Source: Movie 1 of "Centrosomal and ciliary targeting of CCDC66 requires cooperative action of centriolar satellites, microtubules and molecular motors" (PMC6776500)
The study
The authors use cultured human retinal pigment epithelial (RPE1) cells to ask how CCDC66, a retinal degeneration gene product, is distributed among its locations in the cell, and what microtubules, molecular motors and centriolar satellites (small granules that cluster around the centrosome) do in this.

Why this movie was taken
It is part of the basic description of CCDC66 in cells induced to form a primary cilium. RPE1 cells stably express GFP-CCDC66 at near-endogenous levels (the only marker, shown in white). No separate marker for centrosome, cilium or satellites is shown. In earlier work, CCDC66 was found at the centrosome and satellites of interphase cells. Serum was reduced to 0.5% just before imaging; no other treatment is stated. Single panel, confocal, stacks of 3.5 µm in 0.3 µm steps; whether frames are projections is not stated. One frame every 10 min; the printed clock runs from 0 to 590 min. A scale bar is drawn, but its length is not given.

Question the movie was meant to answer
Where is GFP-CCDC66 in the cell after serum is reduced, and does its distribution change over time, and if so when and how?

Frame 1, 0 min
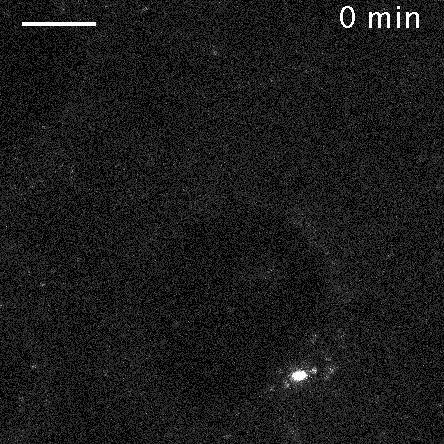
An RPE1 cell keeps its two centrioles in a centrosome beside the nucleus, where most of its microtubules are anchored. In other work, centriolar satellites, granules built on PCM1, travel along these microtubules; dynein carries them inward, so they gather around the centrosome and can deliver or hold back proteins needed there. When serum falls, RPE1 cells tend to leave the cell cycle and the older centriole becomes the basal body of a primary cilium, usually over many hours. The movie asks whether CCDC66 stays put or is redistributed between these sites during that switch.

Serum has only just been lowered, so this is close to the starting, interphase-like state. The cell holds most of its detectable GFP-CCDC66 in one compact, slightly elongated focus, most likely the centrosome, with both centrioles too close to separate. Small, dim granules cluster within a short distance of it, as satellites would, though without a PCM1 marker that is inferred from position. A darker rounded area next to the focus is probably the nucleus, which excludes the protein, and the cytoplasm holds little beyond a few faint specks. No rod of CCDC66 extends from the focus, but an unlabelled cilium would be invisible here.

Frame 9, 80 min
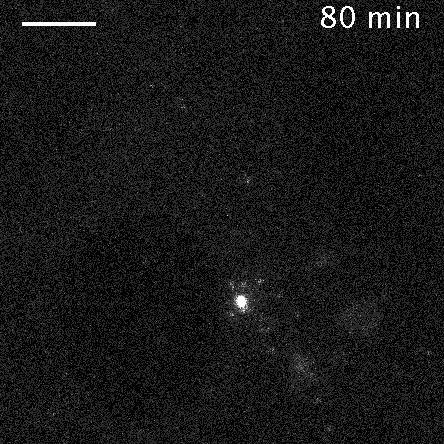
The cell keeps CCDC66 concentrated at its centrosome through the first 80 min of low serum, so there is no lasting redistribution yet. The compact focus persists while travelling by more than a scale-bar length. The dark, probably nuclear, area shares much of the sideways movement, as in whole-cell migration or stage drift. Between 30 and 80 min, however, the focus also slides roughly a quarter of the way round the nuclear edge, so microtubule forces on the centrosome or nuclear rotation and movement probably contribute. Its long axis also turns, as it would if the centriole pair reoriented, though the two centrioles remain unresolved.

The granules around it are more dynamic. They change arrangement between frames, spread farther out at 40–70 min and lie closer again at 80 min, so this looks like turnover rather than net gathering. Motor-driven satellite movement on microtubules would fit, but ten-minute sampling cannot follow individual granules.

A faint patch already lies along the nuclear edge at 10 min; such patches become clearer and rounder from 20–30 min, then shift and change shape. They could be vesicles or autofluorescence, so they are weak evidence for a new CCDC66 site.

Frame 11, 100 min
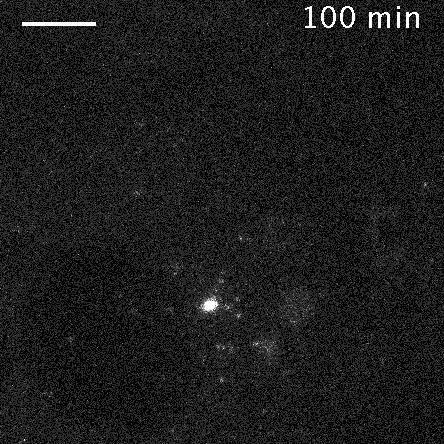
The cell still keeps most of its detectable CCDC66 at the centrosome, while the likely satellites spread outward again. At 80 min the granules lie mostly close to the focus; by 100 min some remain beside it, mainly on the side facing the faint patches, but others are several focus-widths away. The same loosening was seen at 40–70 min and then reversed, so this is better read as satellites being redistributed along microtubules than as a lasting loss from the centrosome. Some granules may also have entered the sampled depth.

The centrosome keeps moving, and its long axis turns again. The two faint patches shift in broadly the same directions as the focus at both steps, suggesting that they belong to this cell and move with it, although stage drift could add to the shared motion. Both also end nearer the centrosome, as organelles carried inward or a contracting cell body might. Their diffuse look still leaves vesicles or autofluorescence more likely than a new CCDC66 site.

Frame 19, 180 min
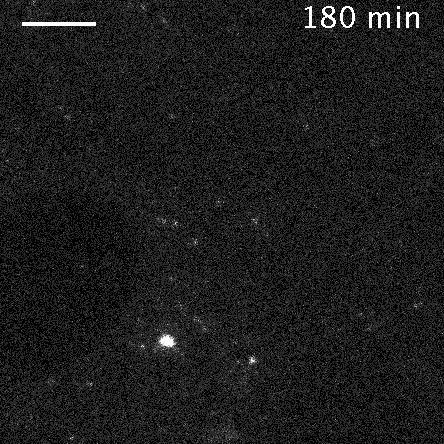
The cell still holds its main CCDC66 pool at the centrosome, while the likely satellite pool gathers and then thins around it. Granules lie close to the focus at 110–140 min and flank it at 140 min. They loosen from 150 min, and by 180 min few remain nearby; one of the brightest sits just over a scale-bar length away. Shifting balance between dynein-driven inward and kinesin-driven outward transport could produce this, as could granules leaving the imaged depth. Earlier spreading reversed, so it is not yet a lasting change. The focus is probably saturated, so any CCDC66 passing from satellites into it would not show.

The centrosome also slides part of the way back along the edge of the dark, probable nuclear area. Both drift sideways together, but along that edge they move in opposite directions, so whole-cell migration or stage drift alone again cannot explain the travel; microtubule forces on the centrosome or nuclear movement probably contribute. The diffuse patches fade as they shift, so they remain poor candidates for a stable CCDC66 site.

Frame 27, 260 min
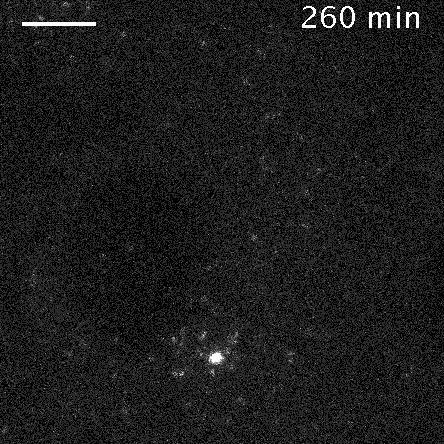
The cell rebuilds its cloud of likely satellites around the centrosome, so the thinning at 180 min was another reversible fluctuation rather than a lasting loss. Granules are again near the focus by 190-210 min, gather mainly on one side along the nuclear edge at 220 min, and lie on several sides by 230 min. At 250 min some form a short row leading to the focus, as granules on a shared microtubule track might. The row is gone at 260 min, which argues against a lasting CCDC66-coated cilium. By then the granules sit in a looser ring, mostly separate from the focus. Dynein-driven return is probable, but granules entering the imaged depth could contribute.

The focus lengthens at 220 min, then looks compact again, so the centriole pair probably tilted or briefly moved apart. The centrosome and dark nuclear area now shift broadly together, as in cell migration or stage drift, unlike their earlier opposing motion. CCDC66 remains mainly centrosomal, with no stable new site.

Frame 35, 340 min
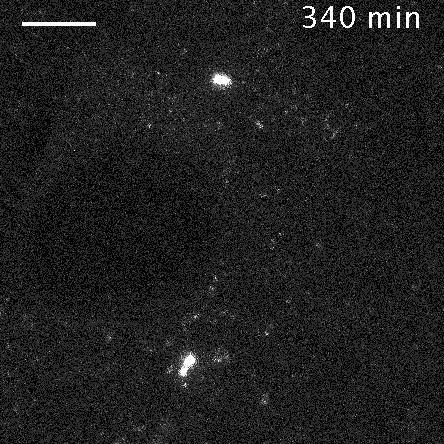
The cell's own centrosomal CCDC66 now extends into a two-part shape, a broad body with a narrower end. The focus is compact at 290-300 min, elongates by about 40% at 310 and does not round up again: it is slightly shorter at 320-330 min, two-lobed at 330, and longest at 340. The centriole pair may be tilting or moving apart, or CCDC66 may be starting to coat a growing axoneme, as in early ciliogenesis. The lengthening at 220 min lasted one frame; this one has already lasted longer, but it must persist before it counts as a cilium.

The likely satellites surround the focus until 300 min, then thin at 310. By 330 min many are offset toward the nucleus, with only a few beside the focus at 340. That resembles earlier reversible swings.

A second bright focus enters from outside the field at 290 min and approaches from the far side of the nucleus. It is probably a migrating neighbour's centrosome rather than a product of this one, which stays intact, and its two similar lobes at 290-300 and 320 min suggest a resolved centriole pair. The gap between the two centrosomes narrows, so stage drift alone cannot explain the movement.

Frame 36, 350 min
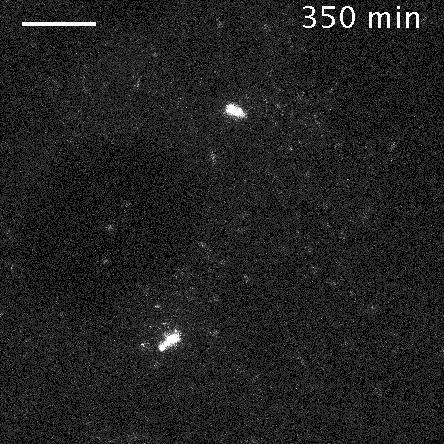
The cell keeps CCDC66 in an extended structure at its centrosome, and this time the lengthening does not reverse at once as it did at 220 min. The narrow end is still attached to the broad body, is at least as long as at 340 min, and now looks more like a short rod than a second lobe. The whole shape swings round together, as a rigid structure would. That makes CCDC66 on an early ciliary axoneme, with the broad end at the basal body, somewhat more likely. A tilted or slightly separated centriole pair remains possible, since neither a cilium nor a centriole marker is shown.

The likely satellites sit mainly by the broad body, on its nuclear side, while the side cluster seen at 340 min has dimmed. Transport inward or a change of depth could explain this.

The two centrosomes come closer by more than half a scale-bar length, each shifting toward the other, so stage drift cannot account for it. If the second belongs to a neighbour, migrating, overlapping cells would fit.

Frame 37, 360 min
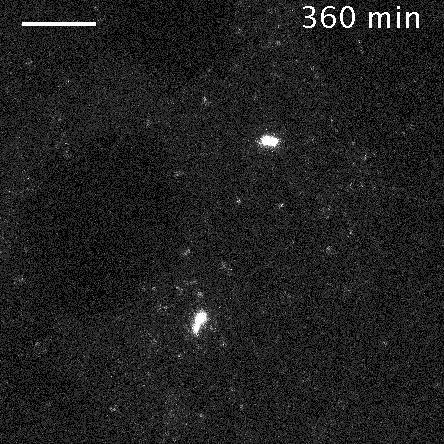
The cell keeps CCDC66 in its extended centrosomal structure for a third consecutive frame, so the lengthening has now outlasted the brief one at 220 min. The narrow end still joins the broad body, with overall length about the same or slightly less than at 350 min, and the whole shape turns further without coming apart. Persistence with rotation fits CCDC66 on a short early axoneme, but the lack of further growth leaves a tilted or slightly separated centriole pair open. The second centrosome remains a compact oval, so no similar extension is visible there, though one pointing along the imaging axis would be hidden.

The likely satellites loosen from the broad body into a sparse, uneven scatter, mostly on its nuclear side. This is probably another swing in transport, or granules changing depth.

The centrosomes close by another half scale-bar length or more. Their shared sideways shift could be drift, but their approach cannot be. A second dark, probably nuclear, area now enters the field behind the second centrosome, as expected if that centrosome belongs to a neighbouring cell migrating in.

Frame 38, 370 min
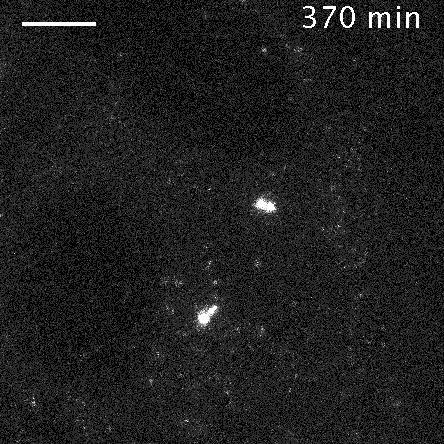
The cell's centrosomal CCDC66 now looks more like a basal body with a short cilium: a rounded body carries a narrower, straight rod, and the pairing has lasted for a fourth consecutive frame. The rod, which pointed away from the second centrosome at 360 min, now points towards it. An axoneme pivoting about its base, or tipping through the imaging axis, would do this without changing length, and overall length is about the same. A thinner rod on a round body makes two similar centrioles seen side-on less likely, though without a cilium marker a new extension on the other side remains possible.

The second centrosome closes most of a scale-bar length. Both nuclei, the first cell's and the one behind the second centrosome, shift the same way by a similar amount, so stage drift or shared movement probably accounts for much of that step. The first centrosome hardly shifts in the field and so slides along its own nuclear edge while its rod swings, which points to the cell repositioning it. The second centrosome again looks faintly two-lobed, as a centriole pair would.

The likely satellites remain sparse, mostly on the nuclear side, some in the gap between the centrosomes, where either cell could own them.

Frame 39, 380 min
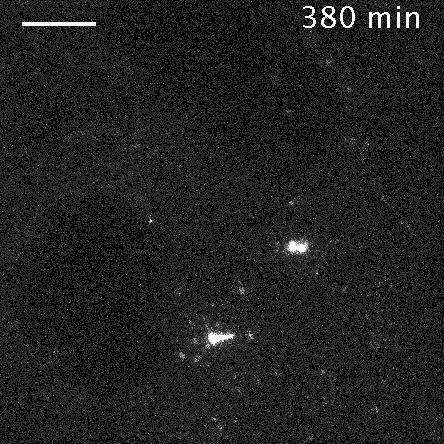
The cell keeps its CCDC66-bearing rod for a fifth consecutive frame, which strengthens the reading of a short early cilium on a basal body. The rod still tapers from the broad body and has swung by roughly 40 degrees. From the centre of the base to the tip it is about a sixth longer, little enough for tilt to explain, so the axoneme, if that is what it is, is pivoting or tilting and growth is not yet established.

The second centrosome offers a useful contrast: it again clearly resolves into two rounded lobes of similar size, as expected of a centriole pair side by side, with no rod. Its cell has probably not built a comparable CCDC66-coated extension, unless one points along the imaging axis.

The likely satellites gather again around the broad body, mostly on the side away from the rod, with one granule beyond its tip. Inward transport is probable, though depth changes could contribute.

Both centrosomes move in broadly the same direction, the second about twice as far, yet the gap barely narrows. Shared drift may contribute, but the unequal steps imply real migration too.

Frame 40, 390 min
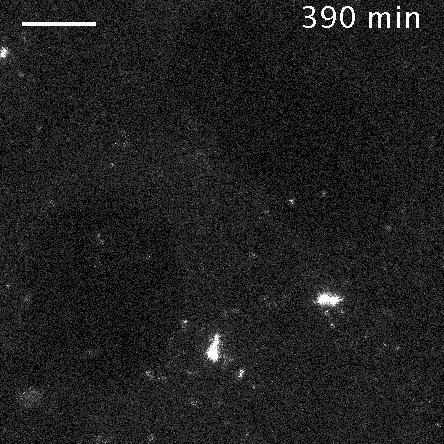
The cell retains its CCDC66-bearing rod for a sixth consecutive frame, and the rod has now swung by roughly 70 degrees around its broad base with almost no change in length. A short axoneme turning with its basal body would behave this way, so an early cilium remains the best reading. The lack of clear growth since 350 min means it could still be a tilted or separated centriole pair.

The second centrosome lengthens by only about 10-15%; its two lobes remain, with a slight taper at its far end. Its centrioles may be moving apart or tilting, or CCDC66 may be starting to extend there too, but one frame cannot decide. It travels most of a scale-bar length, several times farther than the first, and the dark nucleus behind it advances the same way, so its cell is migrating. The gap barely changes, so the earlier approach has stalled.

The likely satellites disperse again, leaving a few scattered granules around the first centrosome and a couple beside the second. A bright focus at the field's edge may be a third cell's centrosome.

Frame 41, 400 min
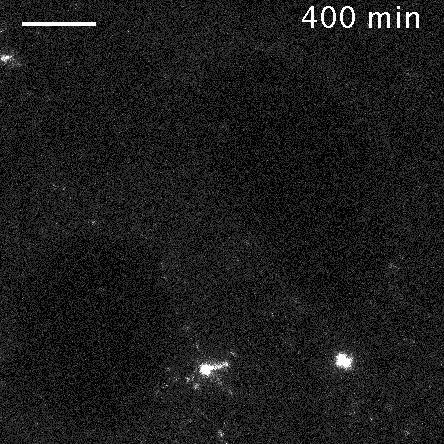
The cell now shows its CCDC66-bearing rod more clearly than before: a thin, dimmer, straight shaft projects from a round, bright body, as an axoneme would from a basal body. This is the seventh consecutive frame with the extension, and its narrowness makes a tilted pair of similar centrioles less likely. The rod swings another 65 degrees or so around its base to point roughly at the second centrosome. From the centre of the base to the tip it is about a fifth longer than at 390 min, so growth may be starting, though better alignment with the imaging plane could explain a single step.

The second centrosome returns to a compact, round shape, so its slight lengthening at 390 min was probably centrioles tilting rather than an emerging CCDC66-coated cilium. It travels most of a scale-bar length while the first moves far less, and the gap widens slightly, so shared drift cannot explain its motion.

The likely satellites gather mainly around the rod's base, opposite its tip, some in short lines, as inward transport on centrosomal microtubules might produce.

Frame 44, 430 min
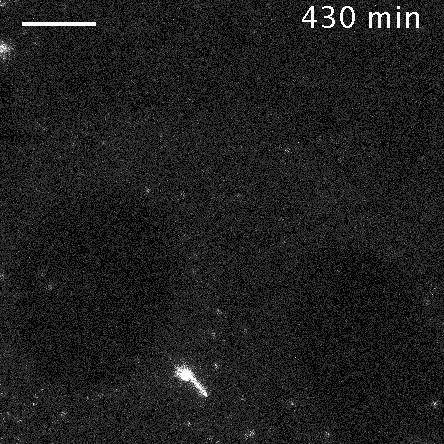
The cell is probably now elongating its cilium and keeping CCDC66 along it. The straight rod on the round, basal-body-like end is about a third longer than at 400 min. Most of that gain is already present at 410 min, and it holds through 430 min even as the rod swings by roughly 55 degrees in the last step. Its shaft is also brighter by 430 min. Simple alignment with the imaging plane, the earlier caution, therefore becomes less likely, and a tilted centriole pair no longer fits well. CCDC66 may be binding the axonemal microtubules as they extend.

The likely satellites lie off to one side of the rod at 410 min, draw close to its base on the nuclear side at 420 min, then thin to a few scattered granules. They may be supplying the base, but similar swings occurred before the rod appeared.

The second centrosome shows two lobes and no rod at 410 min, then is gone by 420. In that step the nucleus behind it travels more than one and a half scale-bar lengths while the first cell's nucleus hardly moves, so the neighbour has most likely carried its centrosome out of the field as it migrated past.

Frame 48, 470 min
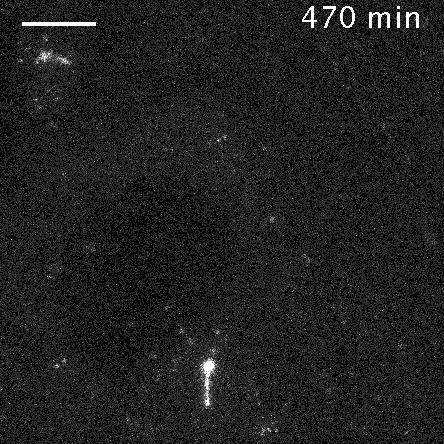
The cell is still lengthening its cilium and keeping CCDC66 along the whole shaft. Measured from the centre of the basal-body-like end, the rod gains nearly a third over 40 min, with most of the gain present by 450 min and more at 470. It swings back and forth by up to about 40 degrees meanwhile, so part of each step could be tilt, but the upward trend supports real axoneme growth. CCDC66 also looks brighter at the tip than along the outer shaft from 440 to 470 min, perhaps a tip pool where axonemal microtubules end. In other work CCDC66 belongs to a group of ciliary tip proteins (PMC12170345), although endogenous staining in mouse kidney cells showed no prominent tip pool (PMC12324684). The base stays by the probable nucleus with the rod pointing away.

The likely satellites flank the shaft at 450 min, thin at 460, then line up toward the base from the nuclear side at 470, as inward transport would produce. They fluctuate while the rod persists, so the axonemal pool looks far more stable.

A neighbour's edge focus, now in view, is elongated from 450 min. By 470 its narrow arm, brighter at the far end, is about as long as the first cell's rod was at 400 min, so it is probably starting a cilium too, though a separated or tilted centriole pair is not excluded.

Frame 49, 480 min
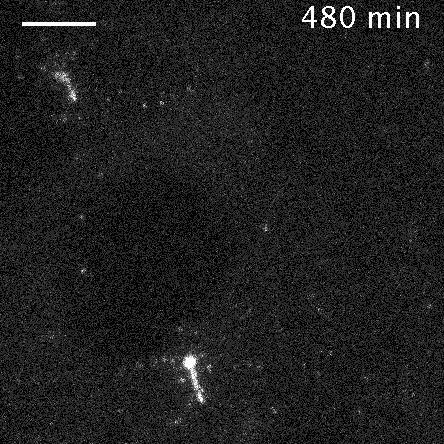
The cell holds CCDC66 along its cilium. The rod is about 5% longer than at 470 min, near its average gain per frame since 430 min but no more than tilt could produce, so this step neither shows nor rules out continued growth. Its tip still looks brighter than much of the outer shaft, as a tip pool would. The basal-body end shifts by about a quarter of a scale-bar length while the tip moves far less, turning the rod about 20 degrees. The cell may therefore be repositioning the basal body, with the tip lagging or held by its surroundings, rather than swinging the axoneme about a fixed base.

The likely satellites change from an approach on the nuclear side to a loose row leading sideways to the base, with two granules beside the lower shaft. They may be using different microtubule tracks, or changing depth.

The neighbour's elongated structure keeps its length while turning about 45 degrees, and its narrow, slightly curved arm now makes a cilium likelier still. It shifts opposite to the first base, so stage drift cannot explain both movements.

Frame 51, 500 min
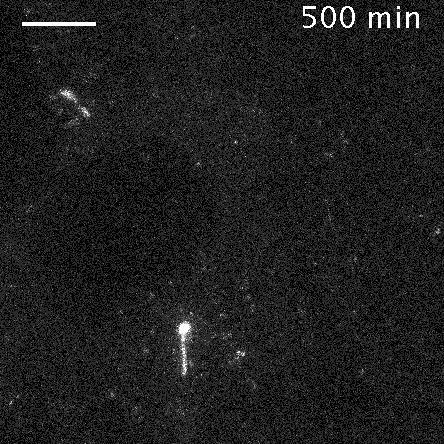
The cell goes on extending its cilium gradually. The CCDC66-bearing rod gains roughly 9% over 20 min, a little in each step, while turning about 20 degrees. Slow axoneme growth fits, though a flatter tilt could contribute. CCDC66 still runs along the whole shaft, but by 500 min it is more even, so the earlier tip pool is less distinct.

The base and tip now travel together, by about a third of a scale-bar length in the last step, toward the probable nuclear side. The tip no longer lags, so the cell is carrying the whole structure.

The likely satellites lose their sideways row, appear mainly on the nuclear side at 490 min, then scatter loosely around the cilium, with a brighter cluster well to one side. Their turnover contrasts with the persistent rod.

The neighbour's structure becomes bright at its two ends with a dimmer stretch between them. That stretch was continuous at 490 min and stays just above background at 500, so an unevenly labelled, perhaps tilted cilium fits better than two separated centrioles, though the latter are not excluded.

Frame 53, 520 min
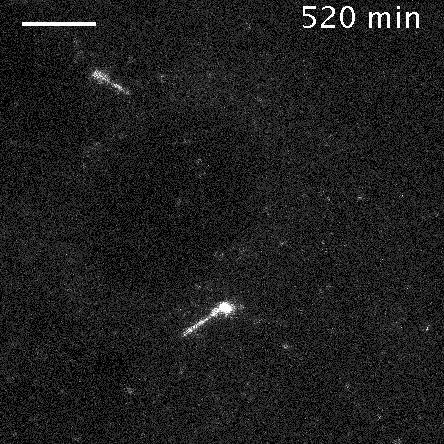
The neighbouring cell now carries what is most likely a short CCDC66-coated cilium too. The dim stretch seen at 500 min is brighter, and at 510 and 520 min a broader end continues into a narrow, tapering shaft, so separated centrioles become less likely. The structure is roughly a seventh longer by 520 min, but it also swings back and forth, so tilt could account for that.

The first cell keeps CCDC66 along its whole cilium, whose length changes little: slightly longer at 510 min, then level. The axoneme turns nearly 60 degrees, in two similar steps, without breaking from its base. Between 510 and 520 min both base and tip move at least half a scale-bar length, and the first nucleus and the neighbour's structure shift in nearly the same direction, so stage drift or joint cell movement probably explains most of this.

The likely satellites flank the base at 510 min, then thin to a small smear behind it and scattered granules, while the ciliary pool persists.

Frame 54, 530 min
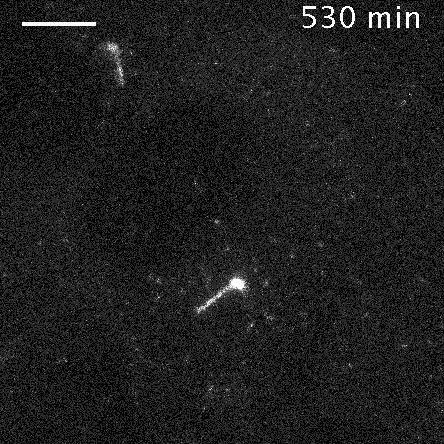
The first cell keeps CCDC66 along its whole cilium with almost no change in length or direction, so axoneme extension appears to have paused or slowed below what ten-minute sampling can resolve. Its base and tip both move by a little over a third of a scale-bar length, and the neighbour's base makes nearly the same shift, so stage drift or shared movement of the cell layer explains this better than independent migration.

The neighbour, by contrast, swings its rod roughly 45 degrees about a base that now looks rounder and broader than the shaft. That shape strengthens the reading of a basal body with a CCDC66-coated cilium, and its length is about the same.

In the first cell, the smear behind the base and the thickening where the shaft joins it are gone, leaving a compact base. They were probably satellites or a tilted second centriole. Likely satellites now form a loose scatter around the base, still turning over while the ciliary pool persists.

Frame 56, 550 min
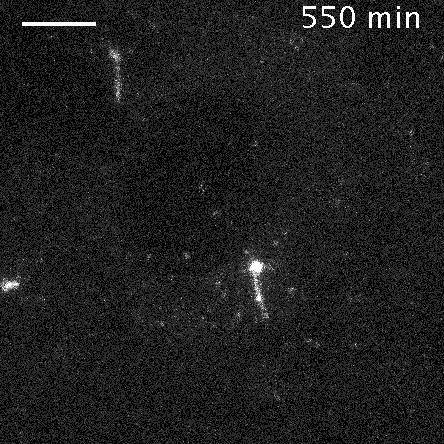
The first cell's cilium bends and whips round while keeping its CCDC66. At 540 min the shaft curves about 50 degrees near its base and the tip has swung roughly 120 degrees; by 550 min it has come partly back and is nearly straight. The axoneme is therefore flexible, and my earlier description of a stiff rod pivoting about its base was too simple. Fluid flow, membrane contacts or cortical forces could bend it. Length along the shaft rises only about 6%, too little to call growth.

At 550 min a bright spot sits about 60% of the way along the shaft, perhaps ciliary cargo, an overlying satellite or a tilted segment.

The neighbour's cilium appears about a quarter longer but also dimmer, so growth or flattening are both possible. The two bases move at different times and in different directions, arguing against drift alone.

Likely satellites remain scattered. An elongated focus now at the field's edge is probably another cell's centrosome.

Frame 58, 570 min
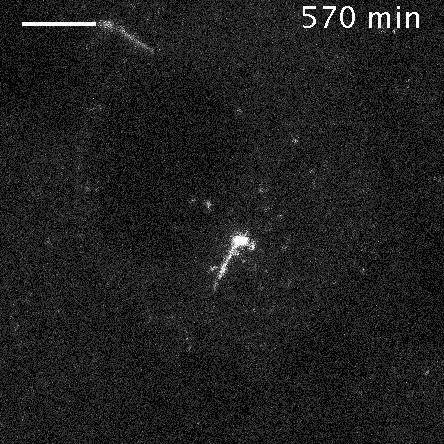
The first cell may be adding a little more axoneme while still keeping CCDC66 along all of it: the cilium is about 7% longer over 20 min, and much of its shaft is brighter at 560 and 570 min. More protein on the axonemal microtubules could explain this, but so could a flatter tilt. The discrete spot of 550 min broadens into a bright stretch, which at 570 again lies about 60% of the way along. The outer third beyond it is dimmer, so the tip may hold less CCDC66 or tilt out of the imaged depth.

The cilium swings nearly 50 degrees by 560 min, then only about 8 degrees back, while the neighbour's swings a similar amount in the opposite sense and gains about 15%. Their opposite rotation points to local forces on each cilium. In the second step both bases shift the same way, by over a third of a scale-bar length, so drift or cell-layer movement probably contributes.

At the first base, a broadening at 560 min becomes a side lobe at 570, either clustered satellites or the second centriole. Likely satellites, sparse at 560 min, reappear by the nucleus and beside the shaft, still fluctuating around a persistent ciliary pool.

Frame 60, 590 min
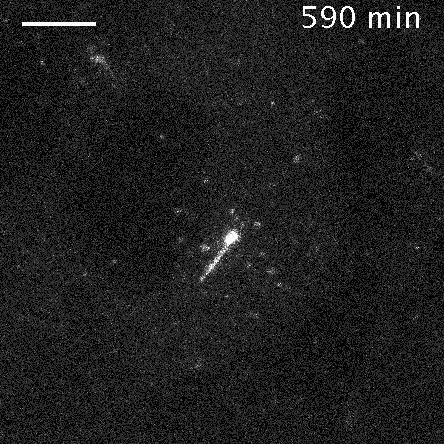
The first cell ends the movie with CCDC66 still along its whole cilium, concentrated at its base and fainter in the outer third, while the axoneme adds no measurable length: it stays within about 5% over 20 min. It turns only about 6 degrees, then roughly 13 degrees back. The bright stretch about 60% of the way along is still there at 580 min and partly evens out by 590, so CCDC66 may be redistributing within the cilium, or the shaft may be lying flatter.

The side lobe at the base is gone by 580 min, which favours clustered satellites over a second centriole, though that could now be hidden behind the base. Likely satellites instead lie loosely on the nuclear side at 580 min, then around the base and shaft.

The neighbour's cilium curves at 580 min, showing that it too can bend, then its base and shaft dim together, probably by leaving the imaged depth rather than losing CCDC66.

Overall, CCDC66 stayed centrosomal throughout, likely satellites fluctuated, and a lasting ciliary pool emerged in the first cell, ambiguous from 310-340 min and clear from 400.

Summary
RPE1 cells keep CCDC66 mainly at the centrosome, with a changing cloud of probable satellites around it. In other work, motors move satellites along microtubules, and low serum favours conversion of the older centriole into the basal body of a cilium.

From 0 to about 300 min the first cell holds CCDC66 in a focus that stays mostly compact, while the centrosome slides to and fro along the nuclear edge. Nearby granules gather and thin repeatedly, probably through transport and changes in depth. A brief elongation at 220 min reverses. From 310 min the focus stays elongated, and by 340 min it has a clear two-part shape. By 400 min a thin shaft projects from a rounded base, and it roughly doubles in length between 400 and 500 min, most likely as the axoneme grows. Growth then slows, and the shaft swings, bends at 540 min and keeps CCDC66 along its length to 590 min, fainter in the outer third from 550. Granules continue to fluctuate, without an obvious lasting loss. One neighbour, followed by its own nucleus, migrates through between 290 and 440 min; its centrosome, in view until 410 min, keeps a centriole-pair shape without a visible rod. Another neighbour extends a similar probable cilium, recognisable from about 470 min, lengthens it until 570, then dims, probably by leaving the imaged depth.

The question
GFP-CCDC66 is at the probable centrosome throughout, with a smaller, variable pool on satellite-like granules. Its distribution changes when a lasting pool appears along a probable cilium: ambiguous from 310 to 340 min, persuasive by 400 min, unmistakable at 500 and 590 min. The centrosomal pool remains as the basal end, so the protein extends to a new site rather than leaving the old one.

The movie answers this partly: location and timing are clear for one cell, with support from a neighbour at about 470-580 min, while a passing cell showed no such pool by 410 min, so the timing probably differs between cells. Without centrosome, satellite or cilium markers, identities are inferred, and CCDC66 might have entered an already existing, unlabelled cilium. Causation by low serum is untested without a control.

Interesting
First, the CCDC66-bearing shaft extends quickly, then slowly: from base centre to tip it is about a quarter of a scale bar at 390 min, 0.6 at 500 and 0.7 at 590. The neighbour's shaft goes from about 0.4 at 470 to 0.7 at 570, reaching a similar length. The axoneme may be approaching a length limit. I am moderately sure, since tilt affects length; three-dimensional measurement with an axoneme or ciliary membrane marker would test it.

Second, CCDC66 is brighter at the tip than along the outer shaft at about 440-490 min, while the first cilium is growing, and no longer so later; the neighbour's growing shaft also has a bright far end. In other work CCDC66 belongs to a group of ciliary tip proteins that together give slow microtubule growth (PMC12170345), but endogenous staining in mouse kidney cells found it along the axoneme without a prominent tip pool (PMC12324684). A tip pool tied to growth is my guess; imaging with a tip marker would test it.

Third, probable satellites keep fluctuating while the ciliary pool persists. CCDC66 might be held stably on the axoneme, or exchange quickly at constant total. I am confident of the contrast, unsure of the mechanism. Photobleaching the shaft, with PCM1 labelled or depleted, would test exchange and whether satellites supply it.

